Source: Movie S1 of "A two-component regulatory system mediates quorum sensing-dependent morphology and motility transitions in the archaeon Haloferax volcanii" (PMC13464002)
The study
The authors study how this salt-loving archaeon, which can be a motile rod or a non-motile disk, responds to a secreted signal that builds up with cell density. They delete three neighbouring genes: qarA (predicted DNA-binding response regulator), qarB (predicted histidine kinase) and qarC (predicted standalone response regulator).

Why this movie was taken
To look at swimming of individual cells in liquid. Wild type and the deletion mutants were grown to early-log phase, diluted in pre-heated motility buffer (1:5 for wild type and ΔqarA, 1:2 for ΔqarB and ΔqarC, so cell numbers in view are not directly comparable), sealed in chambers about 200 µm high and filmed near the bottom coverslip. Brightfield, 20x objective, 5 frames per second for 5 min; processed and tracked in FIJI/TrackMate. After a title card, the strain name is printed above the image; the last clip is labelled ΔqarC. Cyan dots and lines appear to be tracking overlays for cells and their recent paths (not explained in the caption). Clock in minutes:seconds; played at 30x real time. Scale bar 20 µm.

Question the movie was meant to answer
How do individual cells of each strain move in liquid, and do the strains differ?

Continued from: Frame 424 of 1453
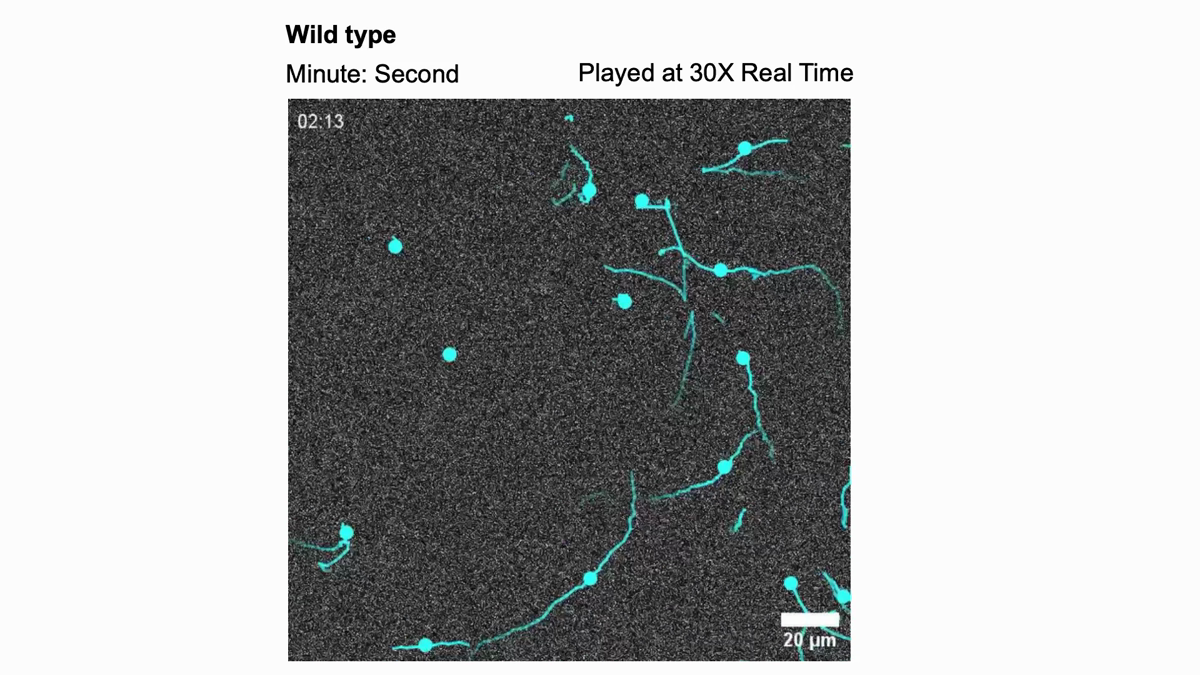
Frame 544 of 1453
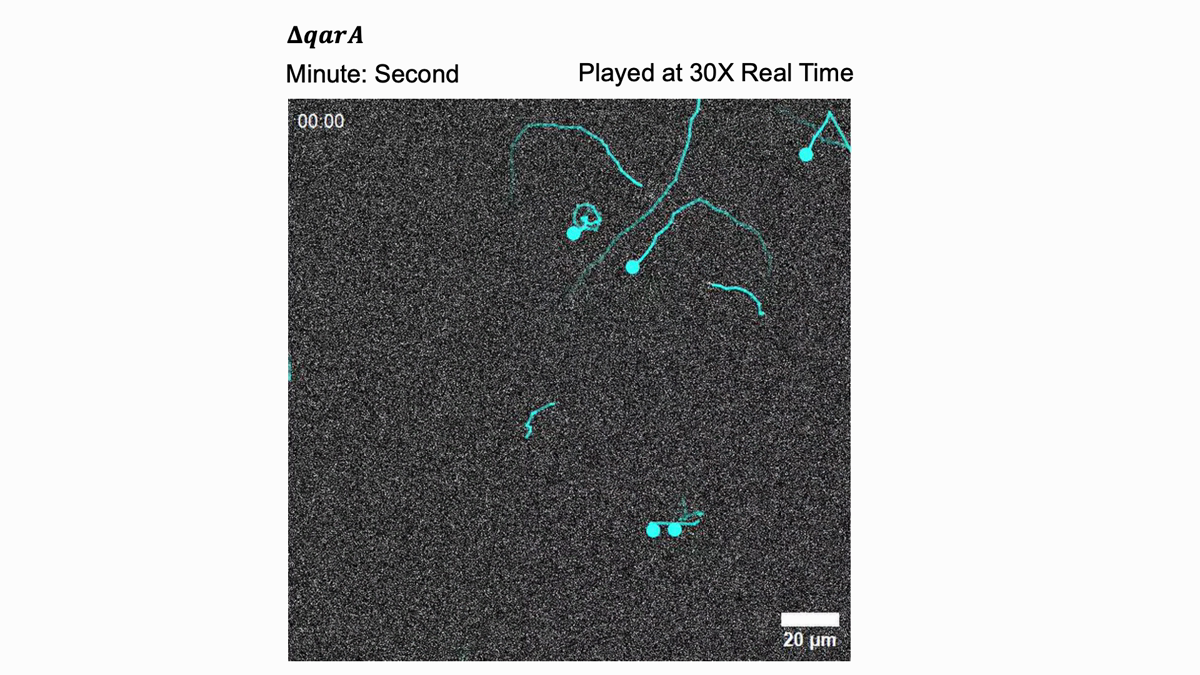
Wild-type cells are still under graded thrust when their clip ends. By 02:29 the large-arc swimmer has gone another 40 µm or so, at least 2.5 µm/s, while the cell on the central path makes only about 1.4 µm/s. The stillness after that is a held final image, since the clock stops too. Filming reportedly lasted 5 min, so this is probably an excerpt; if the clock instead mislabels the full recording, all my speeds would halve.

ΔqarA cells now appear, and their tracks suggest that archaella still assemble and turn without QarA. Three smooth, curved paths run roughly 70–85 µm in different directions, too persistent for diffusion or shared flow. One tight loop about 10 µm across may reflect drag near the coverslip bending a swimmer's course. Two neighbouring markers have only short tracks, perhaps unpropelled cells.

QarA is therefore unlikely to be essential for swimming in early log, when the secreted signal should be scarce. Speeds must wait, because the clock reads 00:00.

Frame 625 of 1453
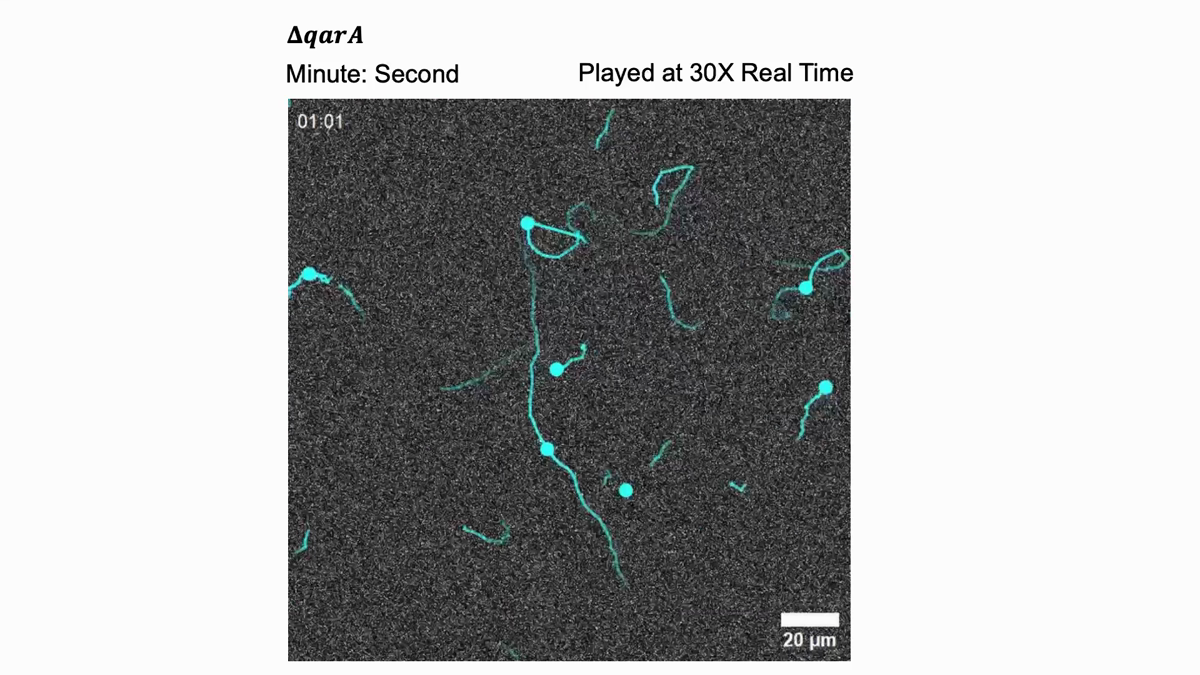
ΔqarA cells swim as fast as the wild-type cells I measured, so archaellar motors can deliver full thrust without QarA. One cell rounds the upper arc and descends past the centre, covering about 145 µm between 00:08 and 01:01 at a steady 2.5-2.9 µm/s. Another crosses its path diagonally at about 3.5 µm/s. Their different headings rule out shared flow.

The cell in the tight loop keeps circling, anticlockwise as displayed and about one turn every 12 s, until about 00:34-00:46. It then breaks out onto a wider arc of roughly 30 µm at 2 µm/s that bends clockwise. Drag near the coverslip, where a body counter-rotates against its archaella, tends to make a cell circle in one sense. In a flagellated bacterium, switching the direction of filament rotation reverses that sense (PMC7834020), so the change of turning direction is probably a motor switch, although leaving the surface or meeting an obstacle could also bend the path.

The spread also resembles wild type: a left-edge cell makes only about 0.7 µm/s, and the lower pair wander without a directed run. The right-hand swimmer's sharp corners could be reversals or tracking swaps. With so few cells, a modest difference in speed or turning could still be missed.

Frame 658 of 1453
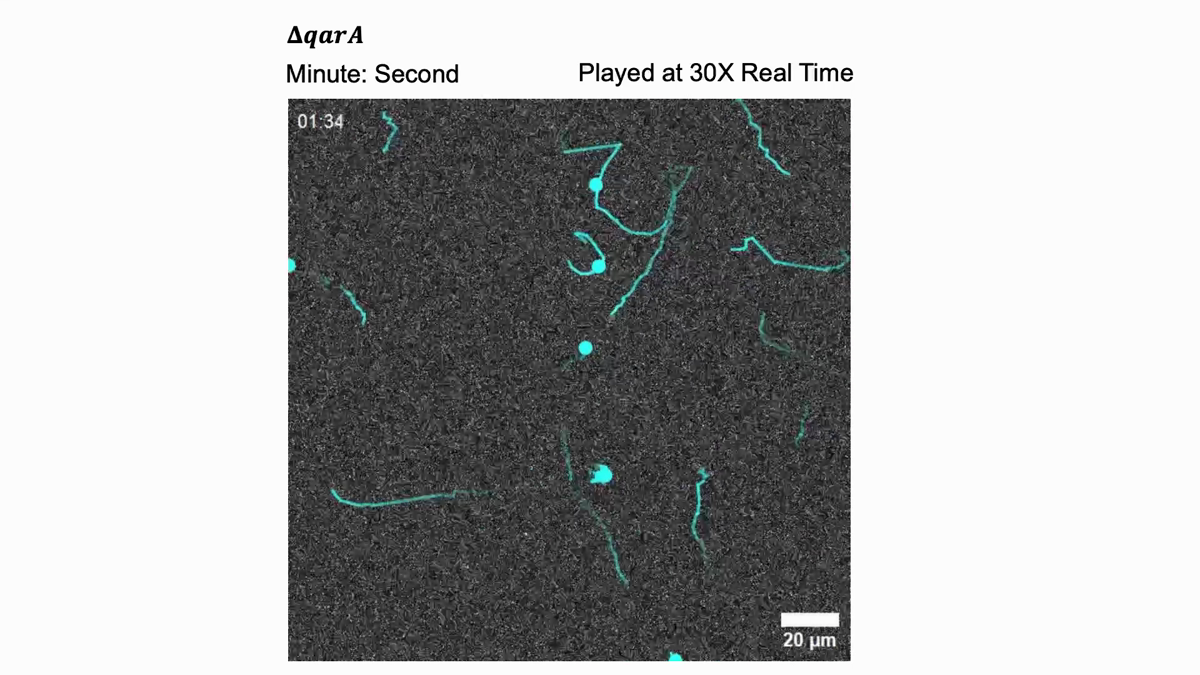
ΔqarA cells keep swimming at full thrust, and one seems to recover it after a turn. That cell enters a sharp tip near the top by 01:13, then leaves along a smooth arc at about 2.5 µm/s. A reversal is likely, though the marker cannot show which pole leads. The descending cell holds about 2.7 µm/s for 20 s before its track ends mid-field, perhaps by leaving focus. The right-hand swimmer turns back around a rounded loop, suggesting steering and not a motor switch.

Slow movement can still be propulsion: the left-edge cell covers some 25 µm in 27 s, too directed for Brownian motion. A central cell moves about 10 µm between 01:06 and 01:13, then stays nearly still through 01:34, as a paused motor or surface contact could cause.

The cell that left the tight loop vanishes after 01:01 and a marker reappears by about 01:25, so the straight link may join two cells. The new arc bends clockwise, like the wide arc and unlike the tight loop. If it is the same cell, it has kept its new turning sense, as expected for surface drag with the motor still switched.

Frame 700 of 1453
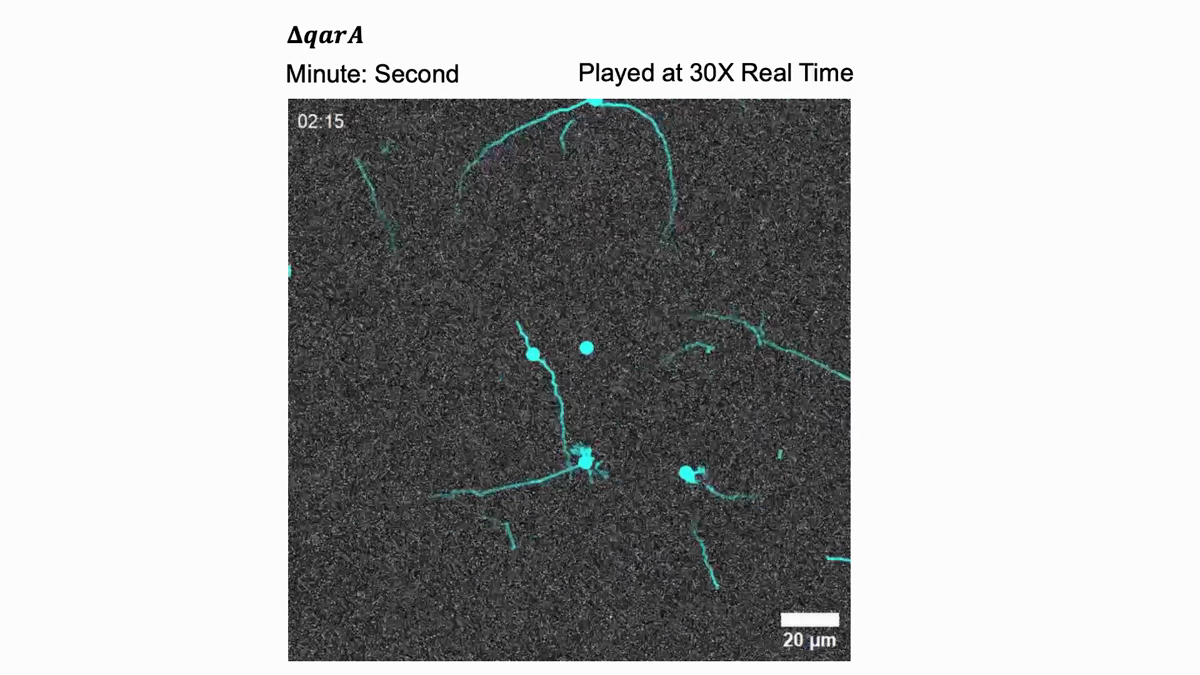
ΔqarA cells keep making long, sustained runs, so their archaella can turn without obvious pauses when QarA is absent. The clearest swimmer climbs from the centre and rounds the upper arc, covering nearly 90 µm between 01:39 and 02:15 at a steady 2.3–2.8 µm/s. Another cell sets out from beside the jiggling lower-central object and holds about 2 µm/s for 21 s, while a third crosses from the left at about 2.5 µm/s; these differing headings again exclude flow. A slower lower-right cell heads away from its jiggling neighbour at 1–1.4 µm/s, repeating the graded spread.

The still central object now looks held, not merely paused: it shifts under about 1 µm in 41 s, when free diffusion should move a cell several micrometres. Pili or other surface contacts could anchor it, though debris is possible, and its earlier 10 µm move may have been a tracker link. The left-hand swimmer's track runs into the lower-central object, so its apparent stop there could be an identity swap.

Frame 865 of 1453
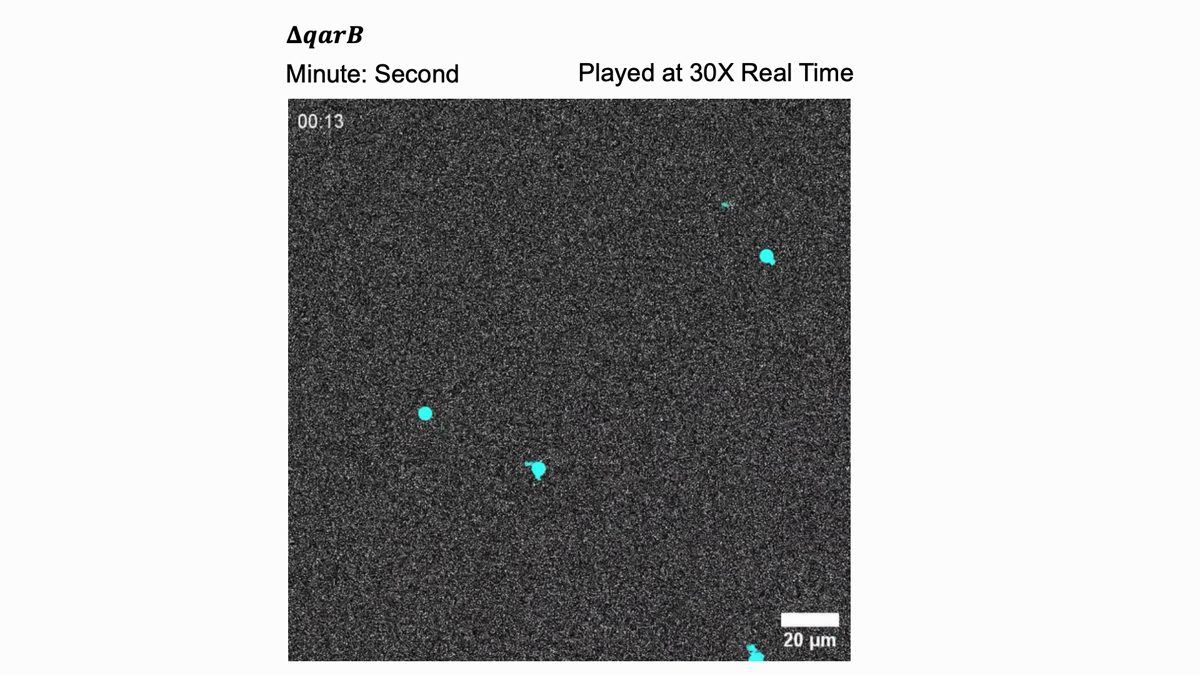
ΔqarB cells show no directed swimming in their first 13 s, whereas ΔqarA cells swam to the end of their clip, where one rounded the upper arc at about 2.5 µm/s and the still central object remained held. The four marked ΔqarB cells each shift only about 1–3 µm, in different directions, and their tracks are compact tangles. Brownian motion alone could move micron-sized cells that far, whereas a wild-type-like swimmer would have gone 30–40 µm. The small shifts suggest that at least some are not firmly attached.

If this holds, losing the predicted kinase mimics losing thrust, although losing QarA does not. QarB may therefore favour motility through a partner other than QarA, perhaps QarC; alternatively, without its kinase, QarA may be left in an inhibitory state. Missing archaella, stalled motors or an early switch to disks remain equally possible, since neither filaments nor cell shape is resolved. Four cells over 13 s cannot exclude rare swimmers.

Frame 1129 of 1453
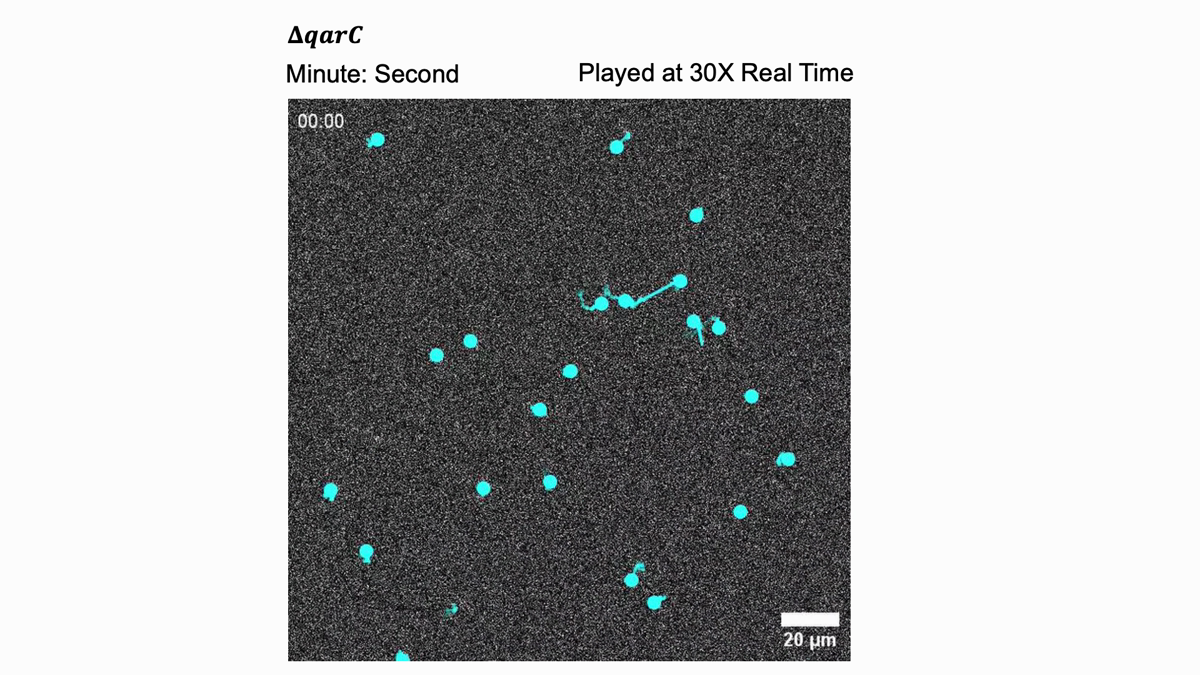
ΔqarB cells show no detectable swimming through to the end of their clip at 02:29. The three original cells that can be followed end only about 3–8 µm from where they were at 00:13, which over more than two minutes is no more than Brownian motion allows. A later arrival shifts just a few micrometres in 50 s. Wild-type swimmers would have gone hundreds.

ΔqarC cells now appear, and their tracks predict the same defect. Of about 20 marked cells, most have tracks barely longer than their markers, whereas wild-type tracks were already long at 00:00. The one straight stretch, about 18 µm between neighbouring markers, may be a tracker link and not a swim.

If movement confirms this, QarB and QarC probably support motility together, perhaps as kinase and partner. A simple phosphate-sink role for QarC becomes less likely, since losing a sink and losing the kinase should push QarA in opposite directions. Missing archaella, stalled motors and early disk formation remain indistinguishable.

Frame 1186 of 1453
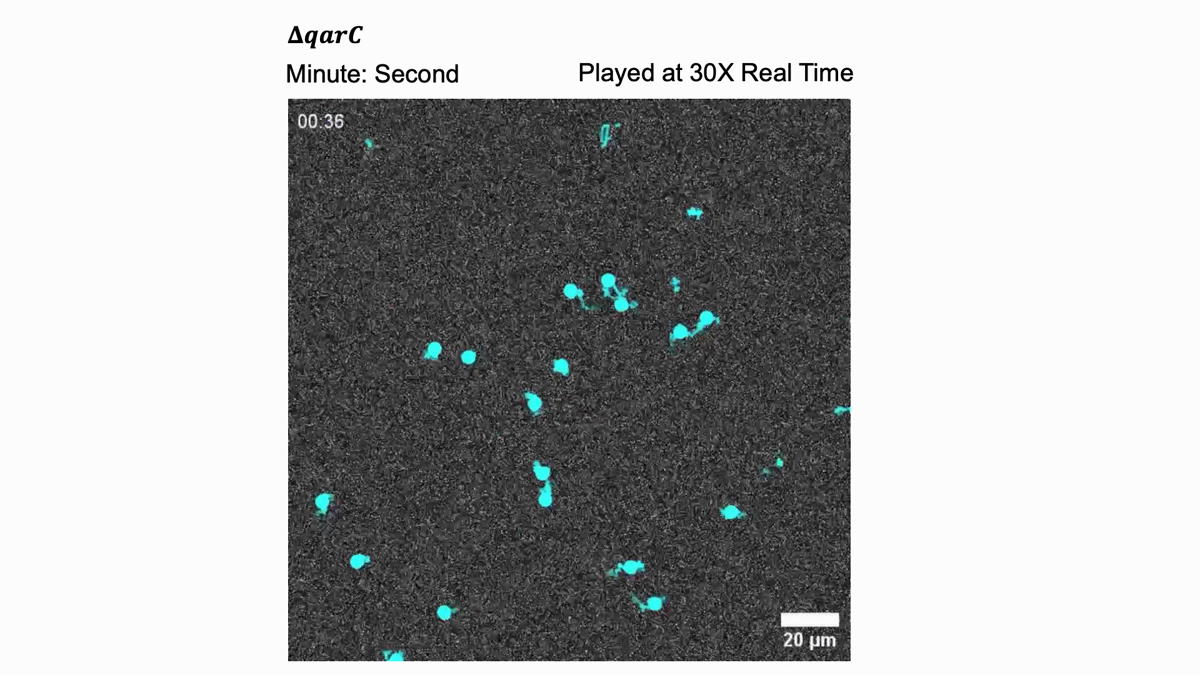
ΔqarC cells jiggle without swimming, which supports what their compact tracks predicted. In 36 s, most cells that can be followed shift only about 2-5 µm, where wild-type swimmers at 3 µm/s would have gone about 100 µm. The largest followed displacements, about 9-11 µm, belong to two neighbours in the upper centre that creep at only 0.3 µm/s or so. Brownian motion could nearly account for that, and most cells share a slight shift to the same side, averaging about 3 µm, so slow fluid or stage drift probably adds to it. Such free wandering argues against firm attachment for most of them.

One exception needs caution: a marker appears to cross the straight 18 µm stretch within 6 s, fast enough for a swim. However, a marker is back at the starting point by 00:09, with others still at the far end, so a link between two cells, one of them missed at 00:04 and 00:06, is more likely.

Losing QarC therefore resembles losing QarB, consistent with a shared route supporting thrust without requiring QarA. Whether archaella are absent or merely idle, and whether the cells are rods or disks, remains unresolved.

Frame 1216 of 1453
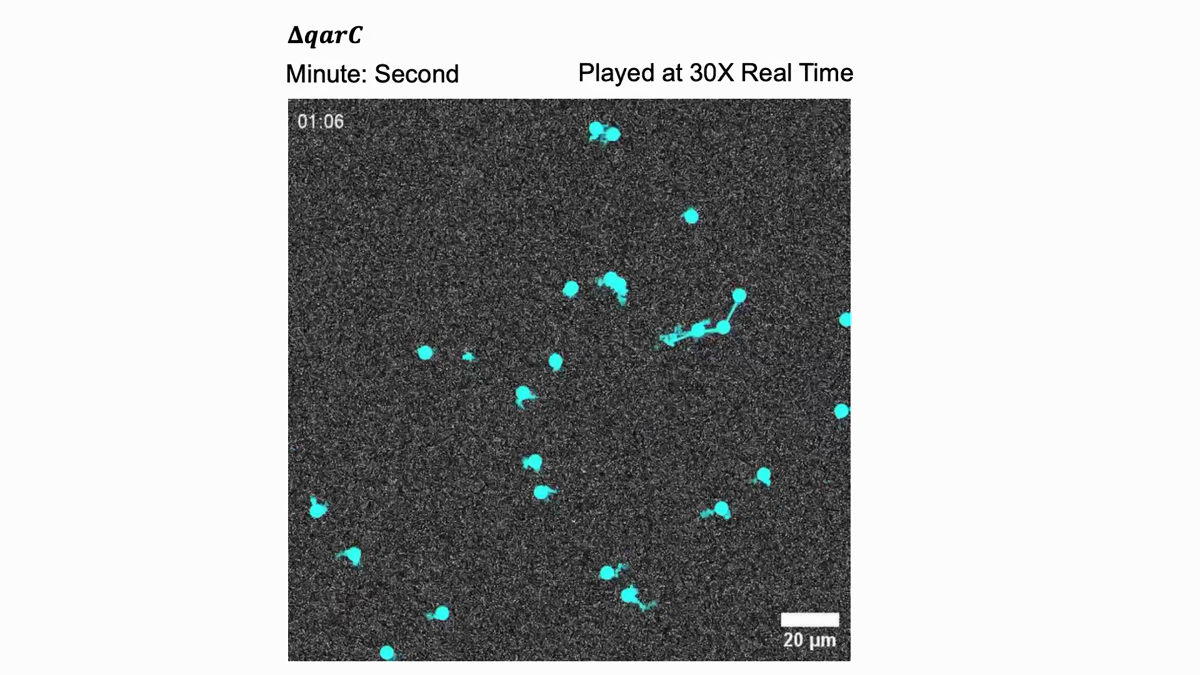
ΔqarC cells still make no clear directed swims. Most that can be followed end this 30 s only about 1–5 µm from where they began, while a wild-type swimmer at 3 µm/s would have gone about 90 µm. Most shift toward the same side, so slow drift persists, with Brownian wandering on top. The largest well-followed displacements, about 9 µm, belong to two lower cells moving almost in parallel at 0.3 µm/s, which suggests local fluid movement plus diffusion, although very weak thrust cannot be excluded.

The apparent exception is again doubtful. One upper-right cell stays at the end of a straight track until 00:56, is undetected at 01:00, and a marker appears about 18 µm along the line by 01:06. The tracker has probably bridged two cells across missed detections. Other cells appear mid-field, probably as they drift or settle into focus.

The shortage of thrust is therefore sustained across many cells, not a brief shared pause, but its cause remains unresolved.

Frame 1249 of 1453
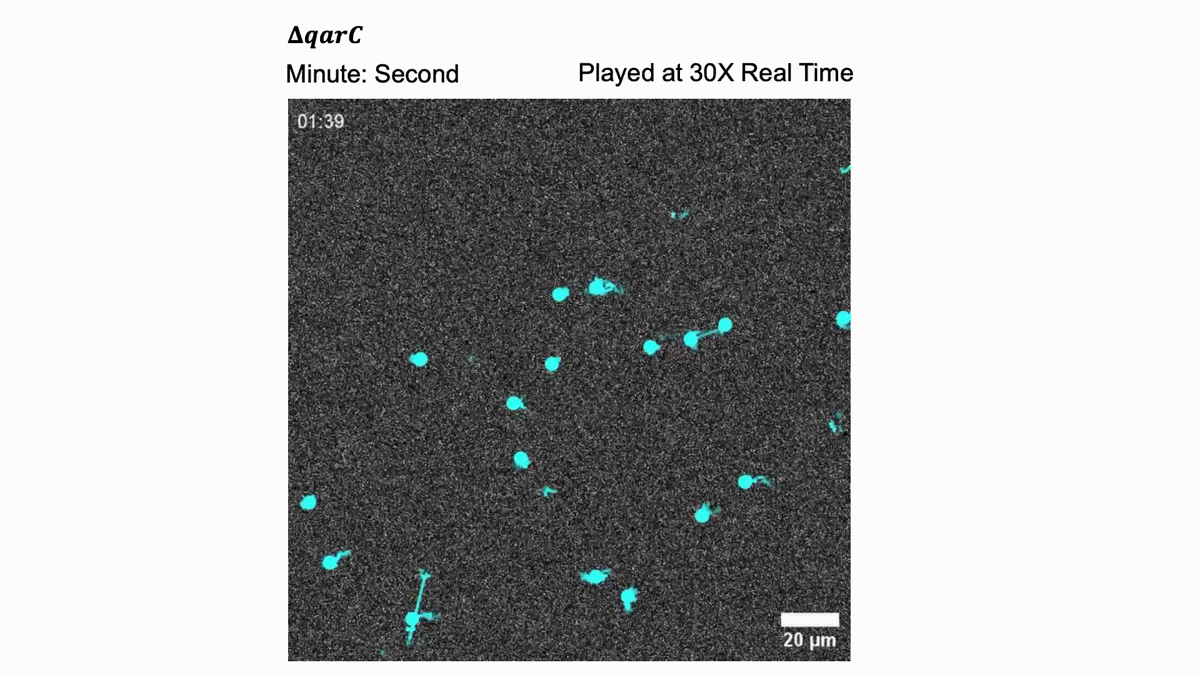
ΔqarC cells still show no sustained thrust, so the defect now spans more than a minute and a half. Followed from 01:06 to 01:39, most move only about 1–5 µm and the farthest about 8 µm, whereas a wild-type swimmer would have gone roughly 100 µm. Nearly all the larger displacements point the same way, so slow fluid or stage drift probably adds to Brownian motion. This also weakens any case for feeble propulsion, which should carry cells in different directions.

The straight upper-right track now looks even more like linked neighbours: three slow cells sit along it at 01:18 and again at 01:39, with detections dropping out between. A new 15 µm straight link at lower left also has markers at both ends at 01:33, so a brief swim is unlikely, though not excluded.

Several cells vanish mid-field without running to an edge, probably leaving focus. Why thrust is missing remains unresolved.

